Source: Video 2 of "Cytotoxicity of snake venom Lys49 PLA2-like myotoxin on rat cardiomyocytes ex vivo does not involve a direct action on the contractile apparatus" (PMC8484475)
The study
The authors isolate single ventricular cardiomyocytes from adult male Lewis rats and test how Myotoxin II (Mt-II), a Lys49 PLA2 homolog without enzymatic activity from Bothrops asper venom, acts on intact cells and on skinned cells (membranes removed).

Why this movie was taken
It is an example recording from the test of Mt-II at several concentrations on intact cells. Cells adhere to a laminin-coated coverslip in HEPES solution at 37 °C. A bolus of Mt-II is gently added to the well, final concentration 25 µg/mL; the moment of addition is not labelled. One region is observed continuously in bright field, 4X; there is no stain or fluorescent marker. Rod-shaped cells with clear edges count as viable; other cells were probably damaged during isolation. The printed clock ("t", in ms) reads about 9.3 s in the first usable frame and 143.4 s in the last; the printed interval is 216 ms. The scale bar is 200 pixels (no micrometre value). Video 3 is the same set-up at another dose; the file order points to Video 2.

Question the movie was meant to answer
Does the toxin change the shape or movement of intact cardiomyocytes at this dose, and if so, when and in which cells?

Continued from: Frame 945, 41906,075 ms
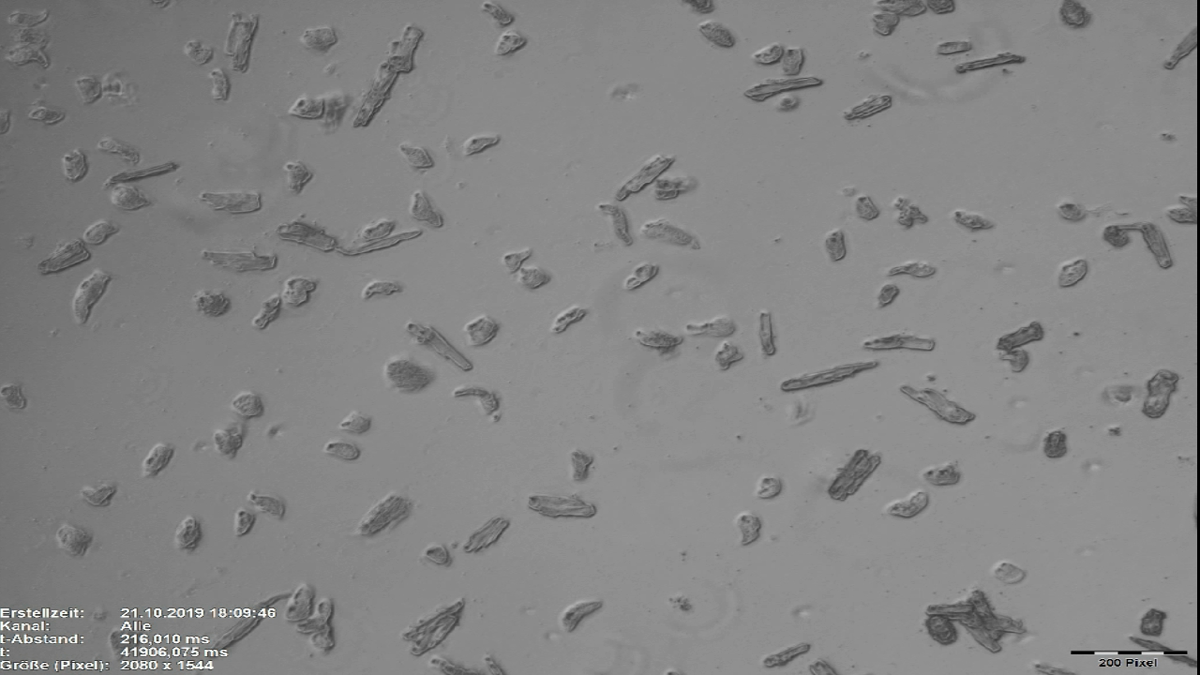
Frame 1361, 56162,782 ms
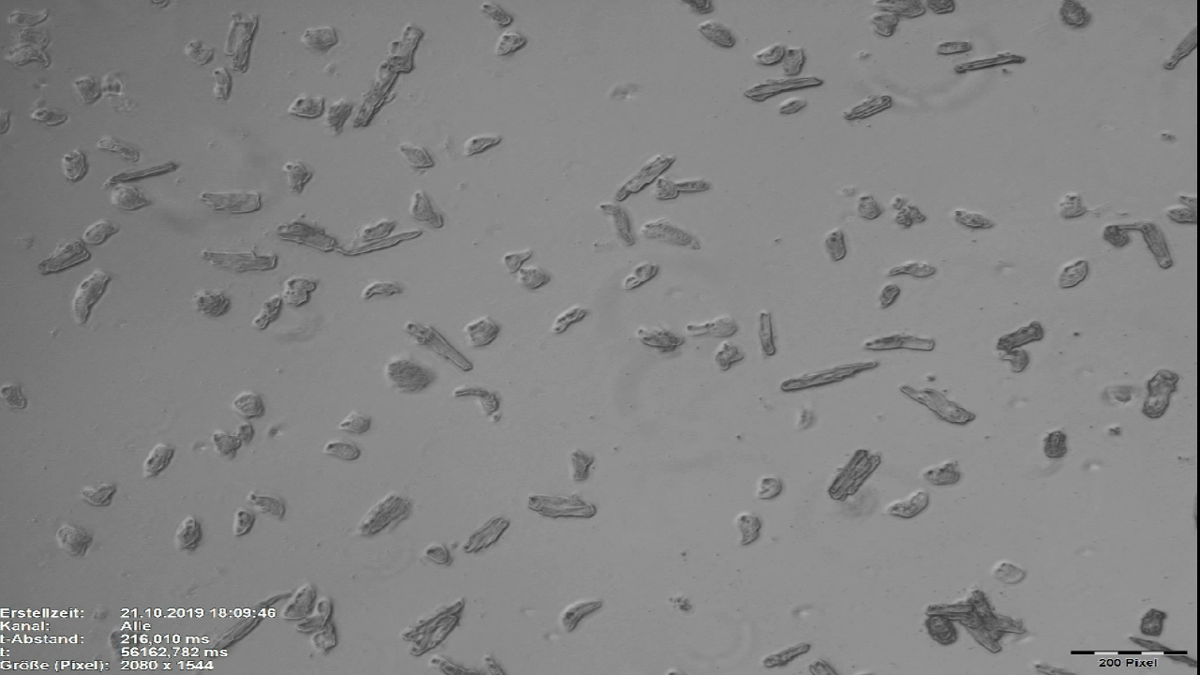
The attached cardiomyocytes keep twitching and relaxing for another 14.3 s without losing resting length. About 22 brief shortenings of 1 to 2.5% occur among the 21 followed rods and bundles, roughly 1.5 per second, close to the rate before the flow. A broad rod repeats about every 5 s; the slender rod against a rounded cell twitches once, near 53 s. They are not synchronized, as expected if each cell's sarcoplasmic reticulum releases on its own schedule. If the earlier flow carried Mt-II, roughly 20 s have passed without lasting hypercontracture or an obvious rise in twitching, so simple mixing delay becomes a weaker explanation; slow membrane damage, calcium extrusion, no effect, or addition at another time all remain possible.

The lasting changes are in loose cells. A blurred cell beside the long dark chain has sharpened into a ragged form, a small oval one has come into focus beneath a slender rod, and a compact one beside the central oblique rod now reveals a short rod. These are probably late settling and tipping flat, because neighbouring attached cells keep their resting outlines.

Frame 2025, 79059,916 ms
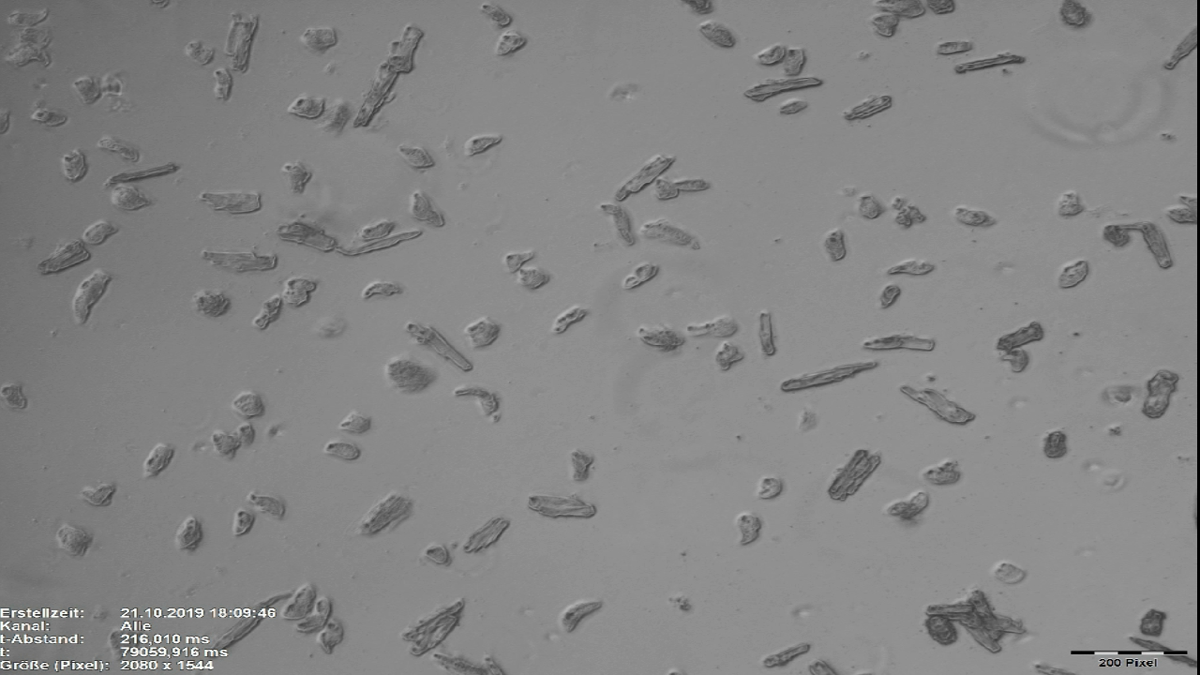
The attached cardiomyocytes keep their resting form for another 22.9 s but are still spontaneously active, with about 39 brief twitches among the followed rods and bundles, or 1.7 per second. The long pale rods, the parallel pair and the slender rod against the rounded cell all take part, each shortening by about 1 to 2% and relaxing fully. Repeated complete relaxation means that ATP supply and calcium removal still keep pace with the releases. If the earlier flow carried Mt-II, about 44 s have passed without lasting hypercontracture in a followed rod and without a clear change in twitch rate. That argues against rapid, gross membrane failure, but a slower leak, no effect, or addition at another time remains possible.

Only loosely held or suspended cells differ lastingly. The ragged cell beside the dark chain has blurred again, so it had not settled firmly as I suggested; it has probably tilted or lifted. A broad shadow below a small cluster has given way to a compact pale outline, probably a cell sinking toward the laminin.

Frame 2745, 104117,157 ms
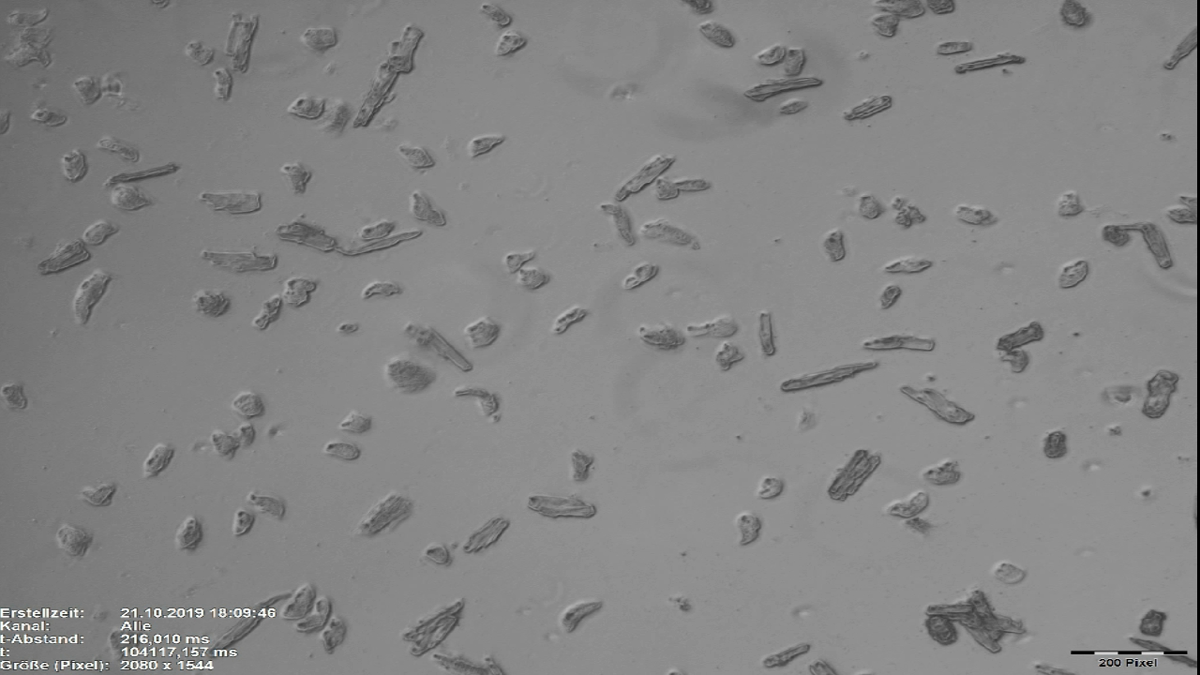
The attached cardiomyocytes still return to their resting length after 25 s more of spontaneous twitching, about 95 s after the first frame. About 43 brief shortenings occur among the followed rods and bundles, 1.7 per second as before. Some are rhythmic: the broad rod contracts about every 5 s, whereas the oblique multi-striped cell gives a single twitch near 80 s. Cells side by side under the same solution thus differ widely, so the pace is set inside each cell, probably by how fast its sarcoplasmic reticulum reloads. If the flow near 34 s carried Mt-II, almost 70 s have passed without lasting hypercontracture in a followed rod. Rapid gross rupture of the sarcolemma therefore looks unlikely, but a slow leak offset by calcium extrusion, no effect at this dose, or addition at another time all fit.

The pale outline below the small cluster has become a small, sharp, compact cell slightly to one side, supporting my reading that it was sinking. A new diffuse shadow beside a slender rod is probably material drifting above focus, since that rod keeps its outline.

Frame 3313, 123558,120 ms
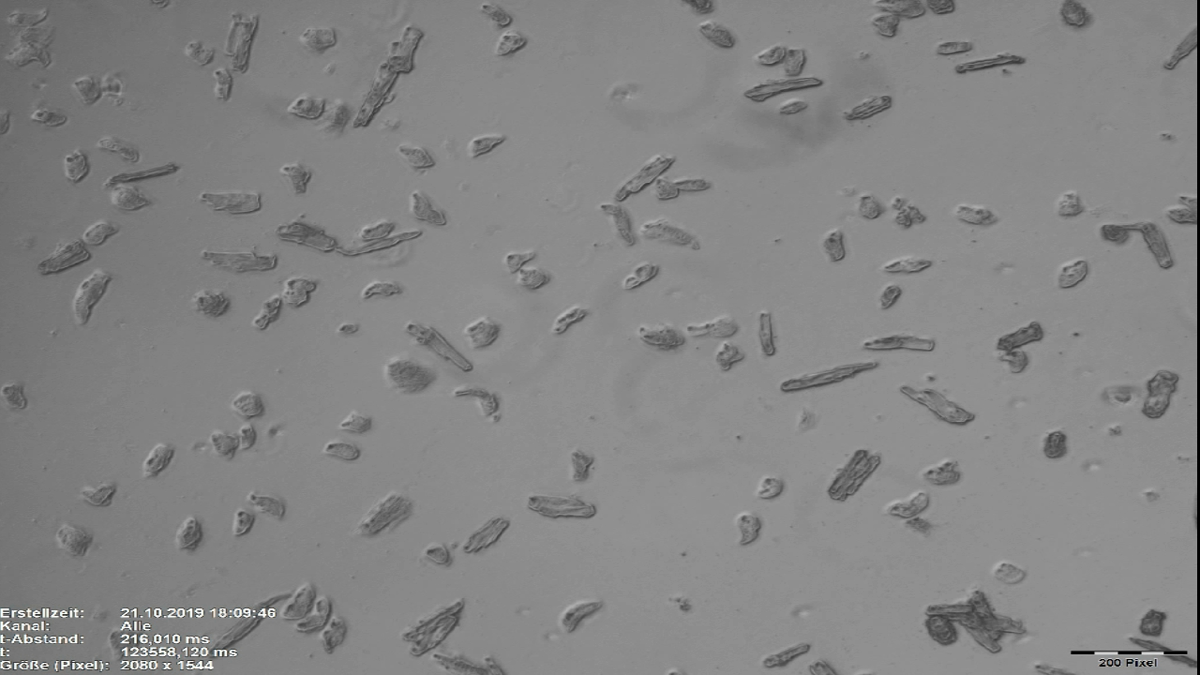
The attached cardiomyocytes twitch on for another 19.4 s, with about 38 brief shortenings among the followed rods and bundles, and still recover their resting length about 114 s after the first frame. The injured cells keep their form.

The twitches look like travelling contractions: the two ends of many rods move inward a quarter of a second to a second apart, rather than together as after an action potential. Spontaneous calcium waves, caused by diastolic release from the sarcoplasmic reticulum (PMC3911966), would produce this. In cardiomyocytes generally, heavy calcium overload makes such waves frequent before hypercontracture. Here the rate, about 2 per second over all followed cells, is only slightly above earlier intervals, so the rods do not appear to be approaching that stage quickly. One long pale rod repeats every 6 s or so, faster than at first, but others do not. A small compensated leak, no effect at this dose, or toxin added at another time all remain possible.

The diffuse shadow has drifted past the slender rod without leaving a change, which supports material carried above focus.

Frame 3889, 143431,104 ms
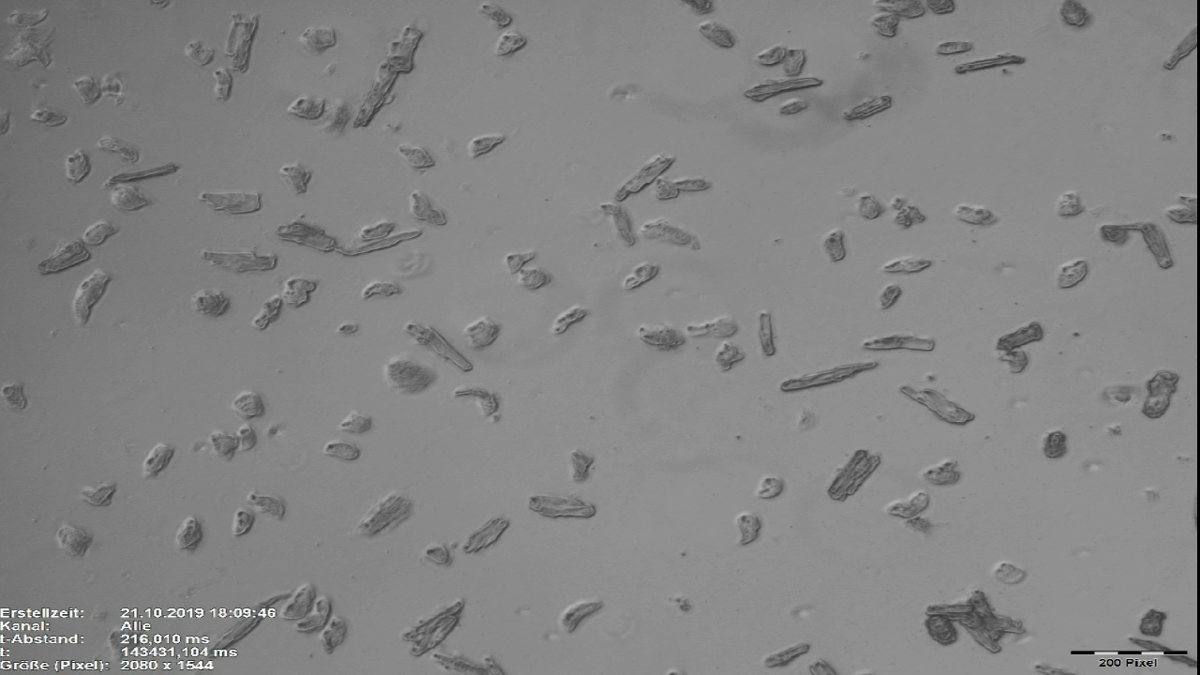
The attached cardiomyocytes end the recording still relaxing after every twitch, about 134 s after the first frame. Over the last 19.9 s about 37 brief shortenings occur among the followed rods and bundles, 1.9 per second. In the strongest, near 132 s, one half of the long slender rod blurs as it moves, its tip draws in slightly, and the cell recovers within about a second. The long pale rods, the parallel pair and the broad rod also twitch and return to the length they had at the start; the injured cells keep their form.

If the flow near 34 s carried Mt-II, roughly 109 s have passed without lasting hypercontracture in a followed rod. The movie therefore shows spontaneous activity but no lasting shape change at this dose. This is early: the description published with the video says the response at 25 µg/mL is slow and final hypercontraction typically takes 15 to 20 min. A small leak that the pumps still compensate is thus plausible, though unproven here.

A faint, rounded outline now lies beside the slender curved cell; it is probably loose cell material near the laminin, not a cell responding to toxin.

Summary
Adult ventricular cardiomyocytes stay rod-shaped while their sarcolemma, calcium pumps and ATP supply let the myofilaments relax. The preparation was already mixed at 9.3 s, with intact rods among many short, probably isolation-injured cells, and suspended cells were drifting, sinking and tipping flat. From about 13.2 s to the end, nearly all the followed rods twitch spontaneously: they shorten by roughly 1 to 2.5% for about half a second, out of step with neighbours, at intervals from 5 s to more than 30 s, and relax fully. Rounded cells do not. At 34.3 s suspended cells jump and many weakly held cells shift within one frame interval, continue moving for about a second, then creep, while the field brightens unevenly by about 2%; the rods stay in place. This fits the Mt-II bolus or handling better than a pause alone, although the clock advances in multiples of 216 ms and could hide one. From 40 to 143.4 s the rods twitch at about the earlier rate and keep their resting length.

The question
The rods do move, but I saw no lasting change of shape attributable to Mt-II. Followed rods had the same resting length at the start and end. Among 21 followed rods and bundles, twitches numbered about 1.8 per second from 13 to 34 s and about 1.8 from 40 to 143 s, so the disturbance did not clearly change them. The twitches could be basal, or an early toxin effect if Mt-II was added before the recording begins at 9.3 s, when fluid was already moving; without a marked addition or untreated control the movie cannot say.

It also ends too early. The published description gives 15 to 20 min for final hypercontraction at this dose. In the companion recording at 50 µg/mL, several rods collapse into dark, compact forms within 12 to 50 s of its clock, so the set-up can show the response. Later work from the field summarizes this study as finding membrane disruption, a cytosolic calcium rise and hypercontraction in intact cardiomyocytes exposed to Mt-II (PMC10499977).

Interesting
1. The rods' ends often move a fraction of a second apart, as expected of spontaneous calcium waves in calcium-loaded rat ventricular cells (PMC5852542). I am confident of the twitches, fairly confident of waves, and unsure whether Mt-II contributes. Calcium imaging before and after a marked addition, with vehicle controls and ryanodine, would test this.

2. Short, injured cells slid during the disturbance while the rods held. Injury may weaken laminin adhesion through lost contact area or integrin linkage. I am confident of the difference but unsure of its cause. Calibrated shear flow with a viability dye and integrin α7β1 blockade would test it.

3. Some rods land upright and then probably tip flat. One blurred cell roughly doubles in apparent length by about 17 s and later twitches as a normal rod. The broad striped cell in the kymograph had largely spread by about 24 s; its jump at 34 s is displacement by the flow. Apparent length would therefore mislead in unsettled cells, including in a fixed-time count of viable rods. Three-dimensional imaging during settling would confirm it.

